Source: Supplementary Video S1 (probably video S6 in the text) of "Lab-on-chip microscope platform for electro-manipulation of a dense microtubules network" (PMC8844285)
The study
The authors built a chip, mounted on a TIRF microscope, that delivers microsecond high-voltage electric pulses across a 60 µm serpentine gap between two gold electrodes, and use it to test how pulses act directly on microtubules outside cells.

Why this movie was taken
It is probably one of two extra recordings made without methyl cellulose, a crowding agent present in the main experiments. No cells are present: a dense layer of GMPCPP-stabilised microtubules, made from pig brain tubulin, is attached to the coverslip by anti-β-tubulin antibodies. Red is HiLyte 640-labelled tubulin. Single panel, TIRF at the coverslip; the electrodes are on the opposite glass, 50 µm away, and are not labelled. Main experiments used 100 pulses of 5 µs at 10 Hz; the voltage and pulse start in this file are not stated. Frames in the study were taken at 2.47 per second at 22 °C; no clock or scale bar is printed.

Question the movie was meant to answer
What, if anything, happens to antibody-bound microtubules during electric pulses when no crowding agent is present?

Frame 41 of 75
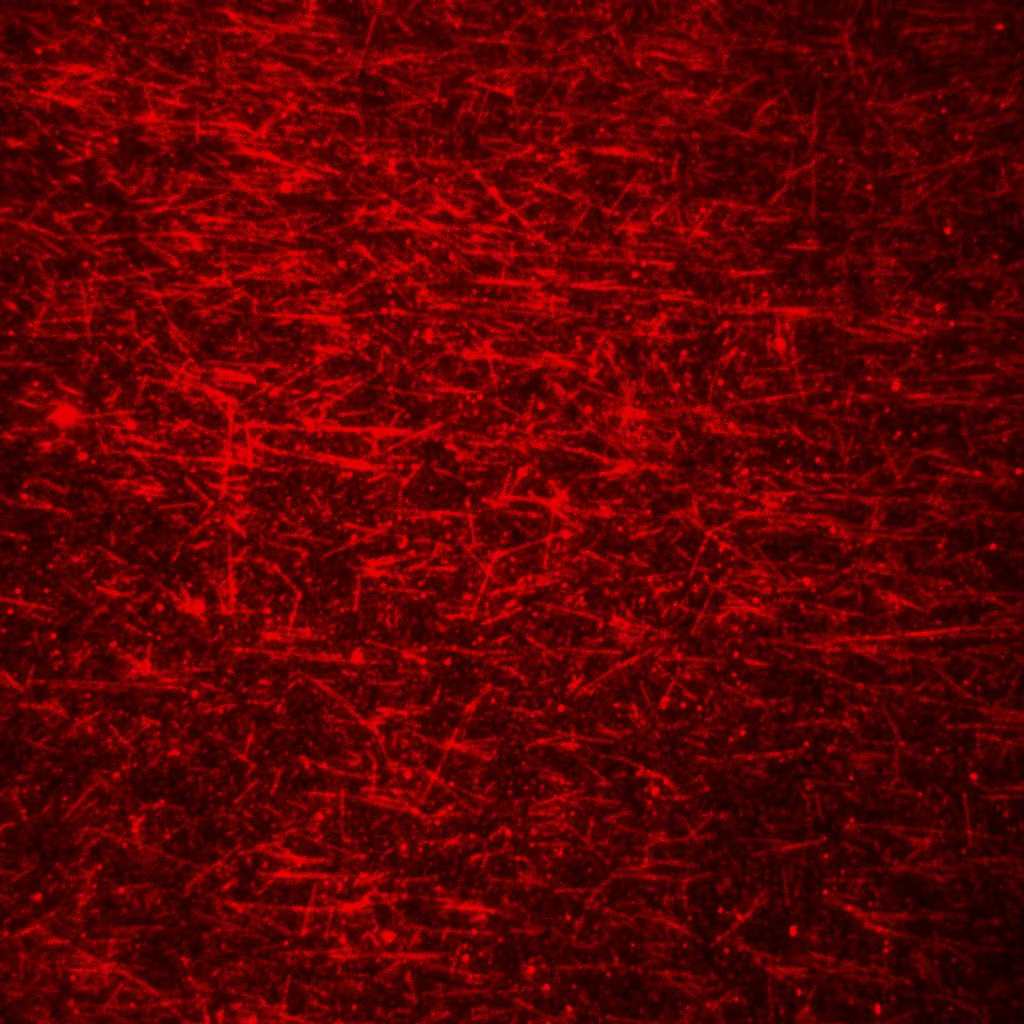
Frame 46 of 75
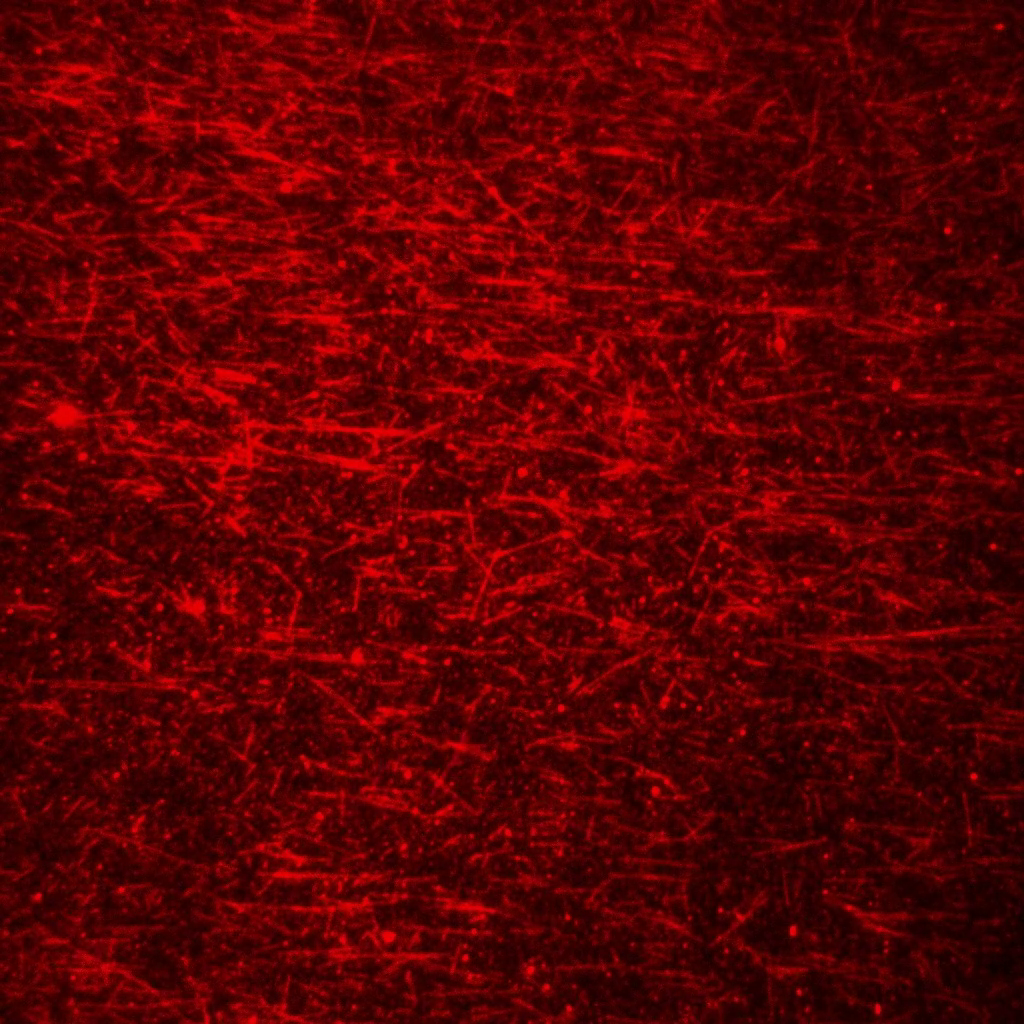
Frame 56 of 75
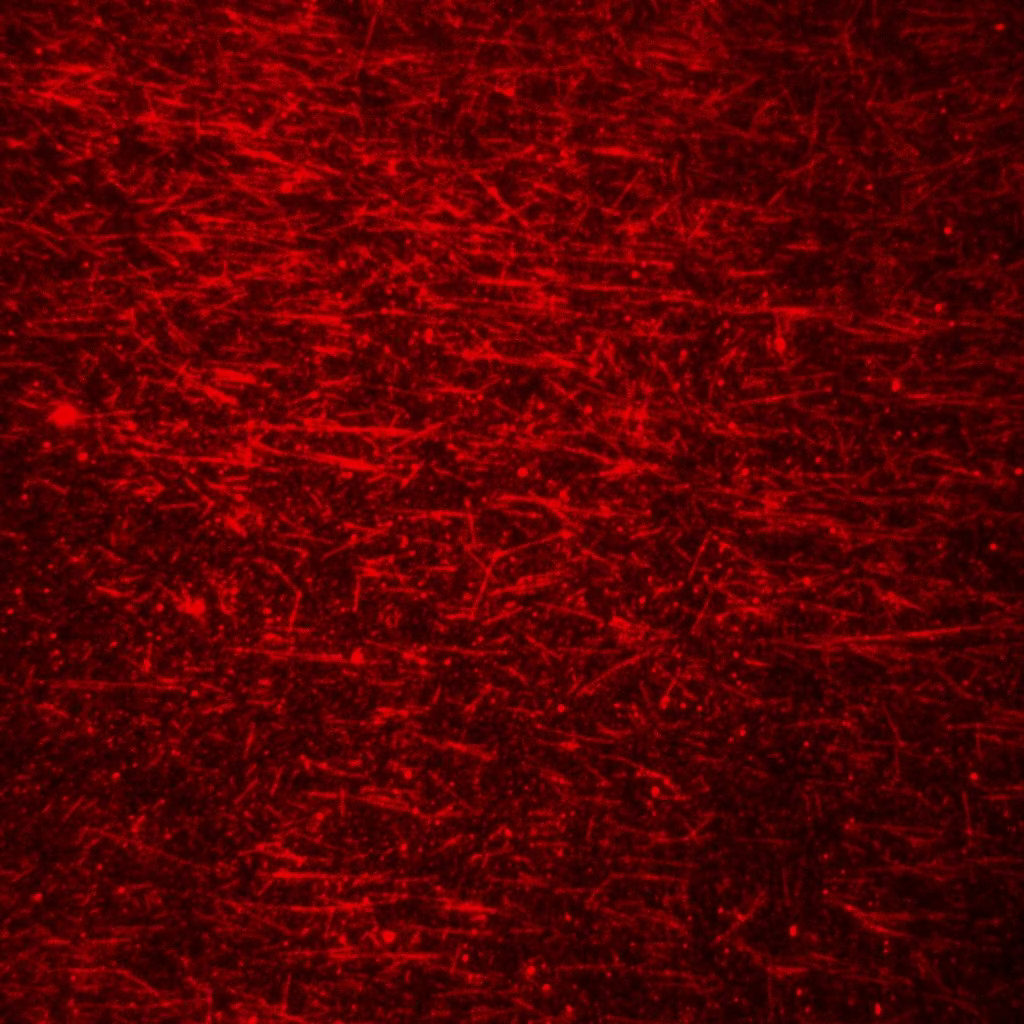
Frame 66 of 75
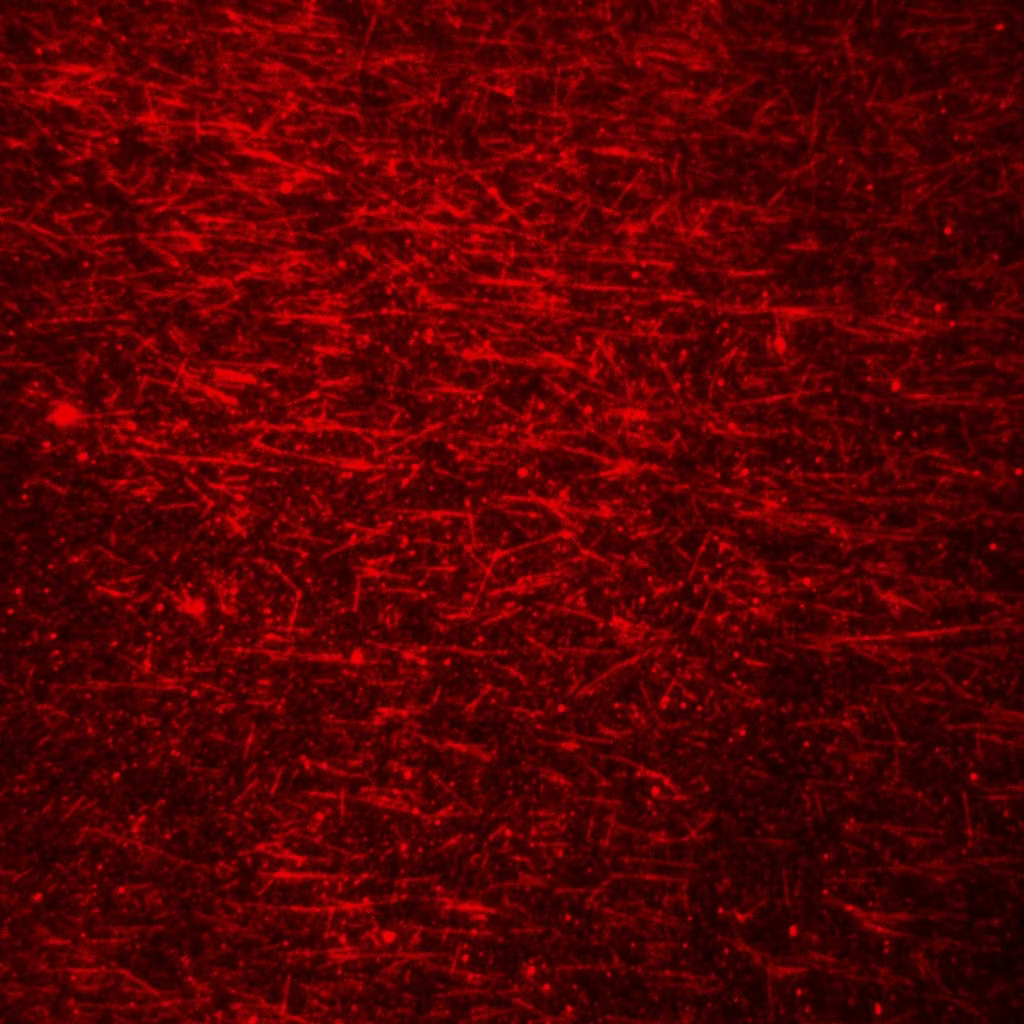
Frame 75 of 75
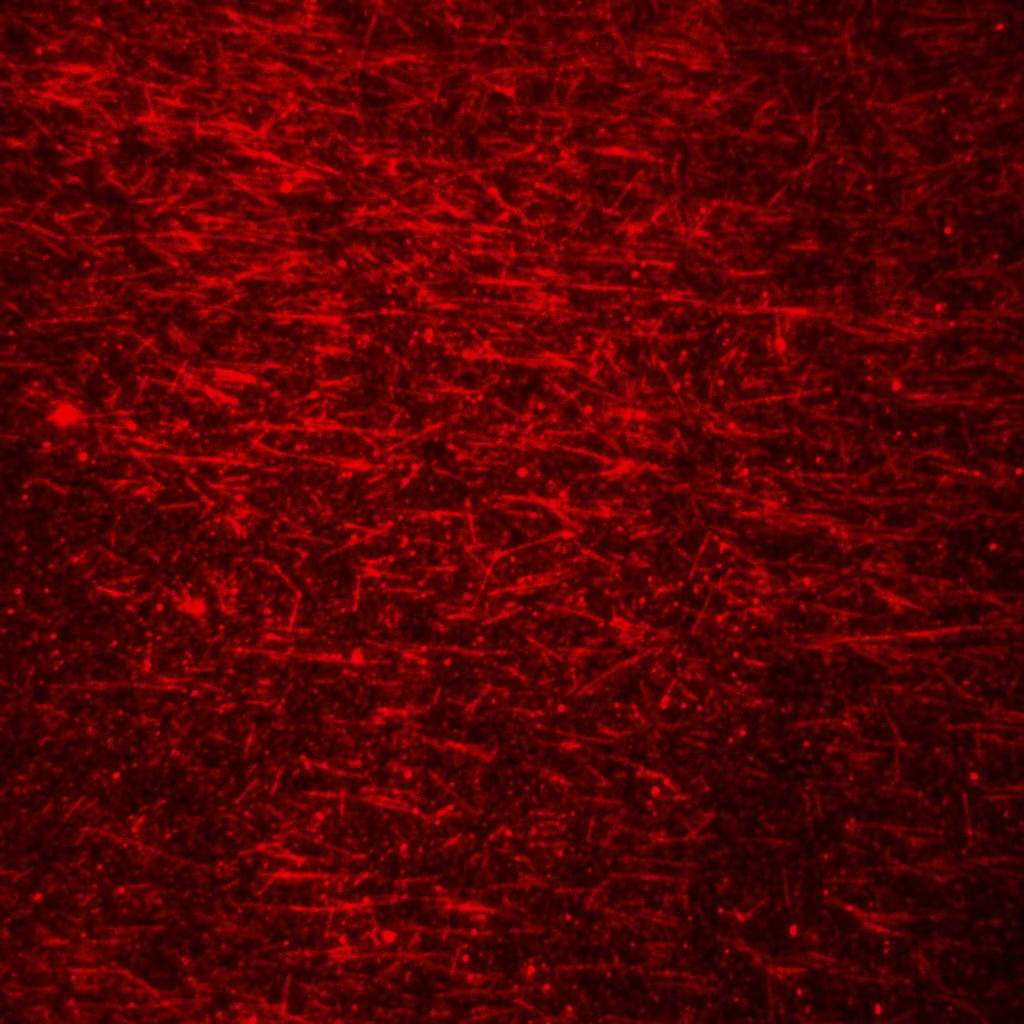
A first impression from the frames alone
Microtubules lying across the shared axis are lost preferentially. Seen: the long upright line at the bright crossing, the slanted filaments near the edge and the long diagonal are all gone by the end, while most long filaments on the shared axis persist. The earlier notes give about 28% signal loss for filaments more than 45° off the axis against about 14% within 15°, with the same bias in the companion recording. Inference: the field or pulse-driven flow may load tethers differently by angle. Filaments not aligned at loading may also simply have fewer antibody contacts, or lie on top of others.

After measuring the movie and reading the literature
Pulses strip misaligned microtubules more often
When electric pulses pull glued-down microtubules off glass, those lying across the shared direction of the mat are lost far more often (27 of 39, against 11 of 50 aligned ones, in the recording where single filaments can be counted), but whether this reflects weaker attachment or the direction of pull is not settled.

In this recording a dense mat of microtubules, combed roughly horizontal by the loading flow, is held to glass by antibodies and hit with electric pulses. The reader noticed that filaments lying across the common direction vanish more than those along it. That is true. Signal kept falls from 0.85 near the axis to 0.66-0.69 beyond 45°, while the same code on pre-pulse frames gives 0.98-0.99 at every angle. Intensity is flat until about frame 39 and drift is negligible.

The companion recording, from another day, buffer and voltage, is sparse enough to count filaments. Of 50 aligned filaments 11 are lost; of 39 lying more than 45° off, 27 are. Outside the affected area the difference disappears, 1 of 16 in each group. The effect is not uniform: 16 of 61 patches in the main movie and 17 of 58 in the companion do not show it, and a smaller pixel bias remains outside the fitted border in both movies.

The cause is not established. The test that would settle it, rotating the chip relative to the loading flow, was not done, and the two directions lie only 11-22° apart. The leading explanation is that misaligned filaments were attached less well when the flow laid them down. Visibly loose filaments were lost more often (15 of 21, against 34 of 98) and were commoner off axis, and the companion's single filaments fit the loading axis better than the electrode border. Yet with loose filaments removed the bias stays: 17 of 28 across against 8 of 44 along. Any remaining difference in antibody number cannot be seen.

The alternative is the direction of pull. Among filaments misaligned by 10-45°, those tilted toward the stripped region's edge, and so more broadside to the inferred field, keep more signal in both movies (0.79 vs 0.69; 0.74 vs 0.50). Against this, counted singly the difference is not significant (6 of 25 vs 14 of 31), it vanishes at larger angles, and the best-survival axis fits the border only in the main movie. Peeling was not observed.

The paper describes flow alignment and filament-to-filament differences in binding, but not angle; its force balance has no angle term, and these videos were not used for its quantitative analysis. Direction-dependent failure of multi-bond contacts is known elsewhere (PMC4871900). I found no report for microtubules under pulses, in open papers only. What stands is an unreported angle dependence in two recordings, with an unresolved and possibly mundane cause.

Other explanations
1. Direction of pull: filaments broadside to the field share load over many tethers, those nearer the field line peel. About 30%. For: border tilts about -15° (main) and -20° (companion), the sense of Fig. 3b; at equal 10-45° misalignment from the loading axis, filaments tilted toward the border survive better, 0.790 vs 0.685 (CI of difference 0.04-0.17) and 0.737 vs 0.503 (CI 0.05-0.41); main best-survival axis -14.7° (CI -27 to -2) fits the border. Against: companion favours the loading axis (above); single-filament asymmetry not significant (6/25 vs 14/31, p=0.16; 17/42 vs 21/43, p=0.52); absent at 30-60° and 45-80° in both movies; 4 overlapping bins were tried, uncorrected. Peeling itself was not observed or tested.
2. Layering or crossing. About 5% as sole cause. Isolated filaments in the sparse movie show the bias, with density in the fit; not testable in the dense main mat.
3. Length or brightness. About 2%. Off-axis filaments are shorter (34 vs 44 px, p=0.014) but length does not predict loss (coefficient 0.08, CI -0.56 to 0.69); brightness 0.55, CI 0.00-1.39, is borderline and in the direction of brighter being lost; angle 0.99, CI 0.55-1.81.
4. Region. About 2%. Bias holds within tiles and inside the border.
5. Electric torque on dipoles. About 8%. No clear 45° peak, loss high to 90°; not excluded.
6. Drift, bleaching, code bias: under 1%.

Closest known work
Nearest for this material: PMC8844285 (source, opened): same movies, pulse detachment, flow alignment, filament-to-filament binding differences. New here: loss counted by angle.
Nearest for the mechanism: PMC4871900 (opened, passages): review of force direction in bacterial attachment, multi-bond contacts fail in parallel or zipper-like fashion. Same principle as the direction-of-pull rival; not microtubules, pulses or filament angle.
Abstract only: PMC10873870 (simulated kinesin on tubulin under four field orientations), PMC5491521 (multiple reversible bacterial tethers).
From memory, not found in searches: orientation-dependent electrophoretic mobility of free microtubules; a lead only.
Searches found no report of angle-dependent pulse detachment of surface-bound microtubules; open papers, titles and abstracts only.

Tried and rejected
Artefacts: bleaching, drift, saturation, code bias by pre-pulse null in both movies. Confounds: region, length, brightness, density, visible looseness. Median wobble is alike on and off axis (0.121 vs 0.129 px, p=0.17), and the measure detects 0.2 px injected jitter, but lost filaments wobble marginally more than kept (p=0.05-0.07) and the loose tail is commoner off axis. Stillest third and half alone: 3/18 vs 7/14, p=0.06; 5/26 vs 10/20, p=0.055. First wobble measure (intensity variation) was unstable and replaced. Sign convention checked with a synthetic +30° line, recovered as 28.6°. My earlier preference for direction of pull was lowered after the single-filament axis comparison.

